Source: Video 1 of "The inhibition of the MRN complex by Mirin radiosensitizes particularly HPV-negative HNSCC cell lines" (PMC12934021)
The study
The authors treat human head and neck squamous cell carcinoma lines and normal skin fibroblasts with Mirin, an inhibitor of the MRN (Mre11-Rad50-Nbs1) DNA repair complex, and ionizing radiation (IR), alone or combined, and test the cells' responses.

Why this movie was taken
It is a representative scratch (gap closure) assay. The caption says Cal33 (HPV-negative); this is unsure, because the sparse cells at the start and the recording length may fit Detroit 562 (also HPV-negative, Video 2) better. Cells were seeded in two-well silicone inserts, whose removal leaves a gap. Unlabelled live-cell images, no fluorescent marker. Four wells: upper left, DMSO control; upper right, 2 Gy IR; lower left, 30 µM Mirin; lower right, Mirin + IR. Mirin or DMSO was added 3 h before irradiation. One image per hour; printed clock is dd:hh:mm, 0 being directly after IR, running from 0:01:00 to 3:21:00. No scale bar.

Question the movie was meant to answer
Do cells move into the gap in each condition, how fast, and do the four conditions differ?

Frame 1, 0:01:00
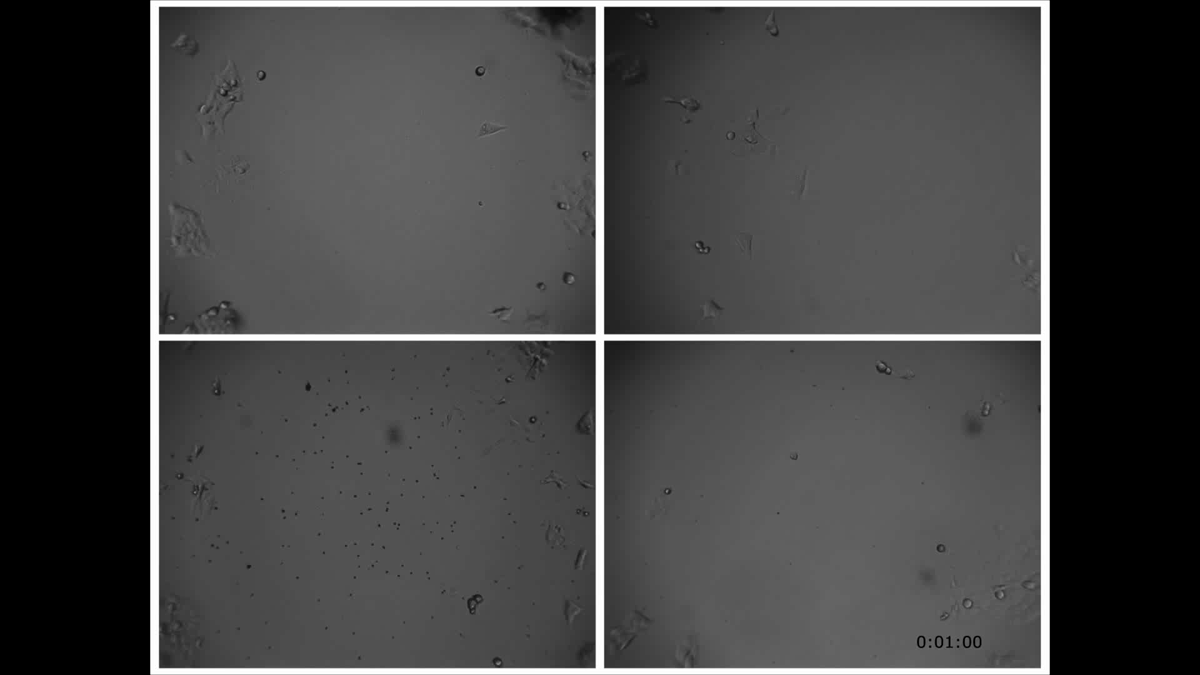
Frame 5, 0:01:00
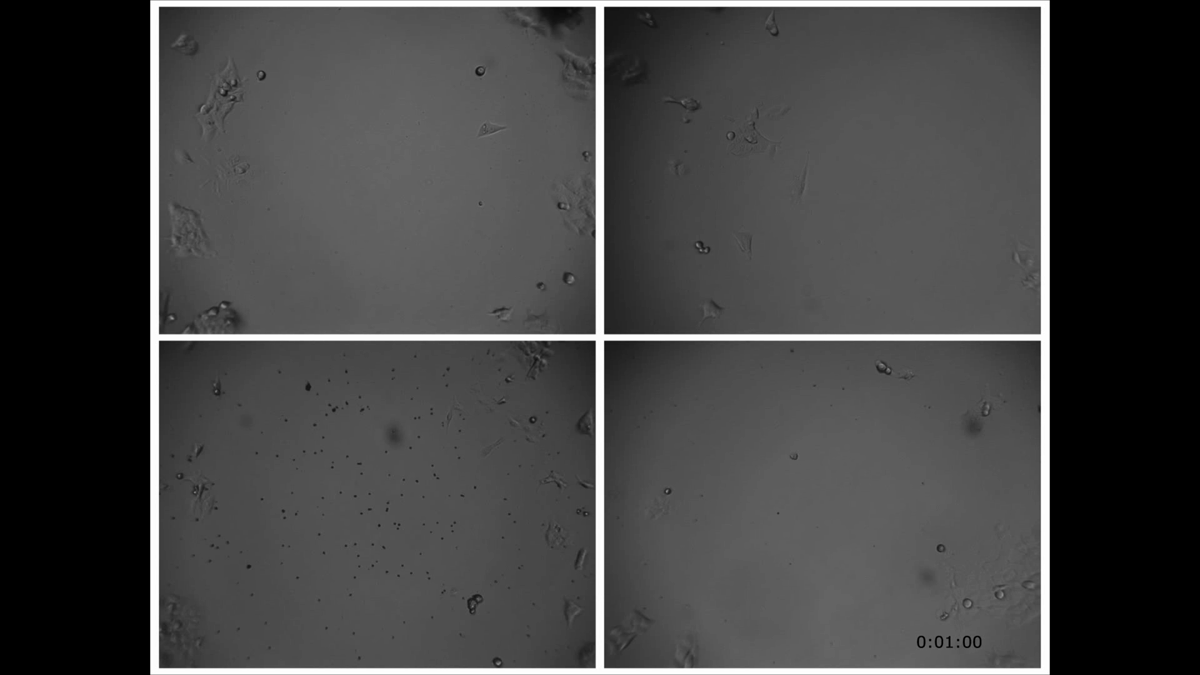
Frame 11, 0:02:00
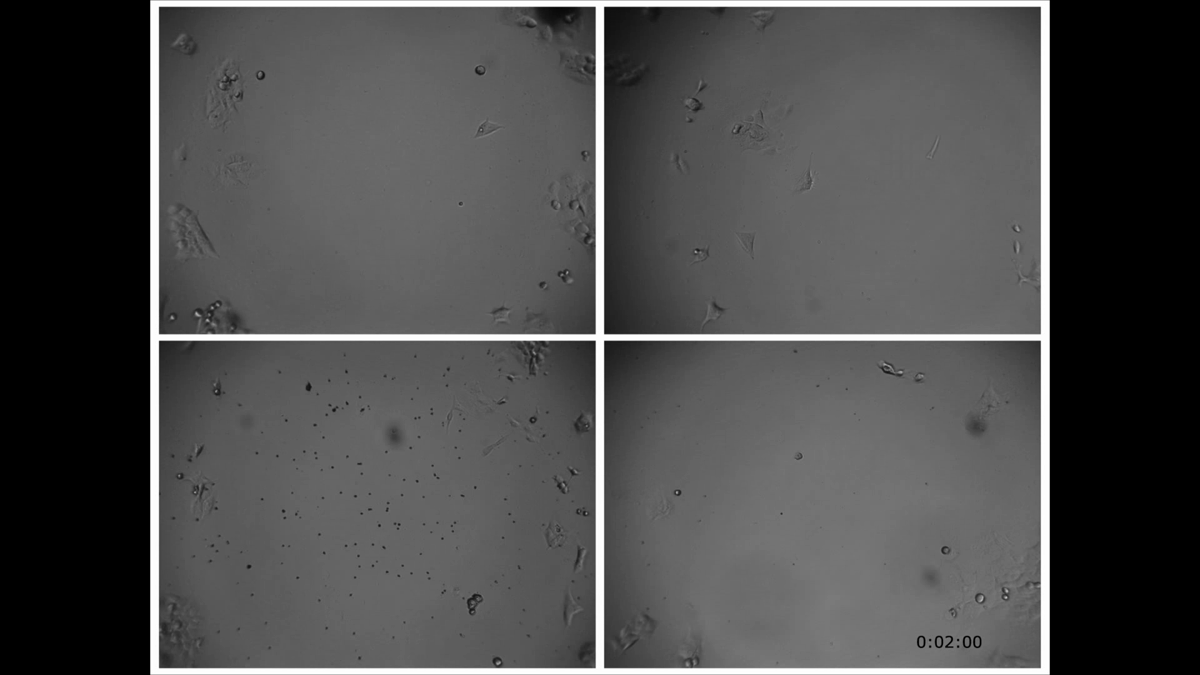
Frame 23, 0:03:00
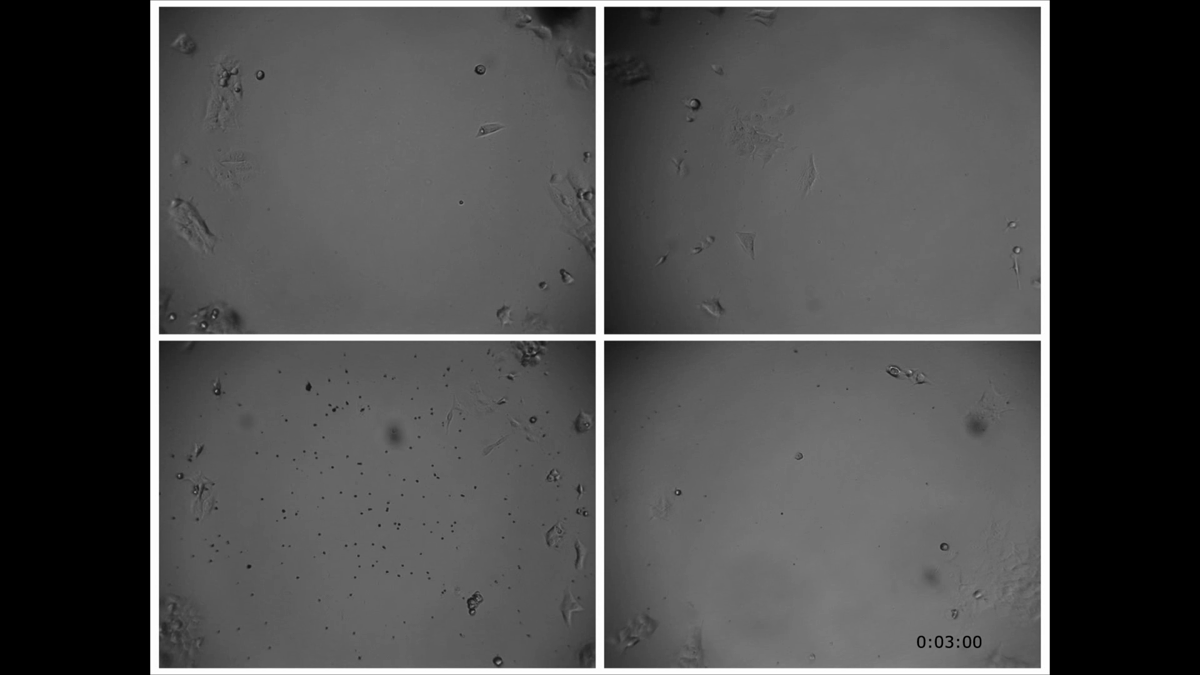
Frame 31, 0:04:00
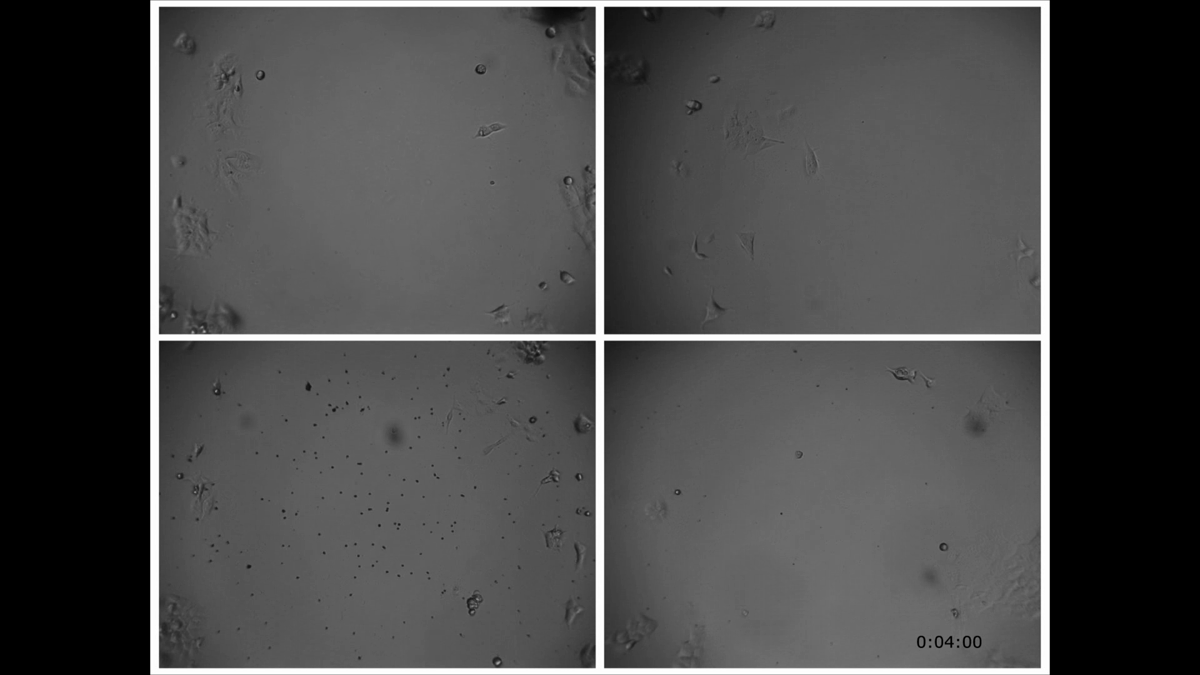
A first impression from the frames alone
Cells keep a spread, fixed-looking shape for 93 h while nearby clumps in the same well still move. The frames show the same spindle outlines and the same group at nearly unchanged positions from first to last image, while a clump a few cell lengths away keeps changing shape. From other work, dying adherent cells usually round, bleb or detach, so a retained spindle shape over almost four days is unusual. Inference: these cells may have died attached, perhaps before recording, or been left paralysed by a local high drug dose. A uniform effect of Mirin would not easily give frozen and active cells side by side. If they are dead remnants, this well cannot be read as slowed migration.

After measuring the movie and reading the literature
Some cells stayed frozen in place throughout
In the drug-only well, flat cells on both sides of the gap keep nearly the same outline for almost four days while neighbours move, round up and clump; they may have been dead but still stuck down when filming began, though no test for death was made.

No viability dye and no image before the drug exist, so death and its cause are untested. What is seen is narrower. In the Mirin-only well, 6 of 7 hand-picked regions of flat cells on both margins stay still for all 93 hours: a single cell, a small group and a colony on the left, and a long spindle, a pair and a group at upper right. After alignment, their texture at hours 7-18 matches that at hours 81-92 with correlations of 0.74-0.97, against 0.98 for stuck specks; 6 of 7 moving objects in the same well give -0.12 to 0.34, and the seventh 0.60. Faint cells in the IR well drop to 0.01, so compression and low contrast alone do not explain the result. Empty background also gives 0.93, so the faint spindle is partly judged by eye.

The regions are close to their final shape in the first image (0.63-0.91). They are not perfectly fixed: the left group changes slowly, contrast falls, and bright bodies on the cells dim. This fits dead, attached remnants better than paralysed cells, which cannot be excluded.

The cause is open. I lean to damage local to this well before filming, because active cells lie beside the still ones and no clear equivalent was seen in Mirin+IR at the same dose. That comparison is one well against one, made by eye at four time points, and a faint object in Mirin+IR may persist. The Methods say fresh medium was added immediately. Rapid killing by Mirin is the main rival: flow cytometry shows death roughly doubled, mostly necrotic, by Mirin alone in Detroit 562 at 48 h. The seventh region settles only at about hour 21; it may have died then, or been a dead cell pushed by a clump. My test did not decide. Neither other movie showed such regions in the tile map.

The text, Figs 2 and 5 and the supplement do not mention the still cells. Fig. 5A, labelled Cal33, matches the file labelled Detroit 562, down to one distinctive piece of debris. The two files are very likely swapped, making this movie Detroit 562. The paper did not quantify that line but calls its loss of migration under Mirin 'obvious' from its video. In this one well, part of that impression comes from cells that never moved during filming, and part from others that round and clump. The contrast with DMSO, where the sheet grows across the gap, remains, and Fig. 5B has no Detroit 562 data. A dye and replicate wells would settle it.

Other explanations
1) Mirin killed a subset within about 4 h, attached (about 25 %). For: the paper's flow cytometry shows roughly doubled, mostly necrotic death with Mirin alone in Detroit 562 at 48 h. Against: no clear equivalent in Mirin+IR or in the Mirin wells of Videos 2 and 3. 
2) Alive but paralysed or quiescent (about 15-20 %). Against: no outline remodelling over 93 h and progressive fading. Not excluded without a dye. 
3) Remnants from something other than this culture (about 5 %). Against: cell bodies, processes and round bodies at hour 1. 
4) Drift, repeated frames or compression: rejected, since neighbours move, illumination changes and faint live cells decorrelate. 
5) Death in place during filming: only the seventh region (1 of 7) could show it. It may instead be a dead cell pushed by the clump; my rotation test was inconclusive.

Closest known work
Nearest opened: PMC12934021 (source). Same drug and very likely same line; reports mainly necrotic death with Mirin alone at 48 h by flow cytometry. Left as new: only the image-level detail that some flat cells in one well stay attached and unchanged for 93 h beside moving ones. 
Not opened, abstract openings only: PMC10341502 (Mirin cytotoxicity and apoptosis in BRCA2-deficient cells); PMC12384366 (ethanol necrosis in HeLa with abrupt loss of adhesion structure, which differs); PMC9047449 (label-free dynamics of apoptosis and necrosis); PMC6327619 (cytotoxic alkaloids in a wound-healing assay). No hit described lasting attached dead cells in an insert assay, but the search covered titles and abstracts only. That drying or chemical insult can preserve cell shape is general laboratory knowledge, not tested here.

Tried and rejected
Compression or repeated frames: rejected. Drift: under 1 px in this well; registration failed in DMSO and IR wells, which were left unregistered, so their low correlations could include some drift, although movement is visible by eye. Tile map: 82 % frozen in this well but 39 % in Mirin+IR, mostly specks and blur spots, so not used as a cell count. Rigid-rotation test for a dragged dead cell: matches up to 0.86 before hour 16, no better than a live cluster (0.86), and the search radius missed the earliest positions; inconclusive. Speck count for drug precipitate: does not separate Mirin from other wells and the detector is unreliable; dropped.

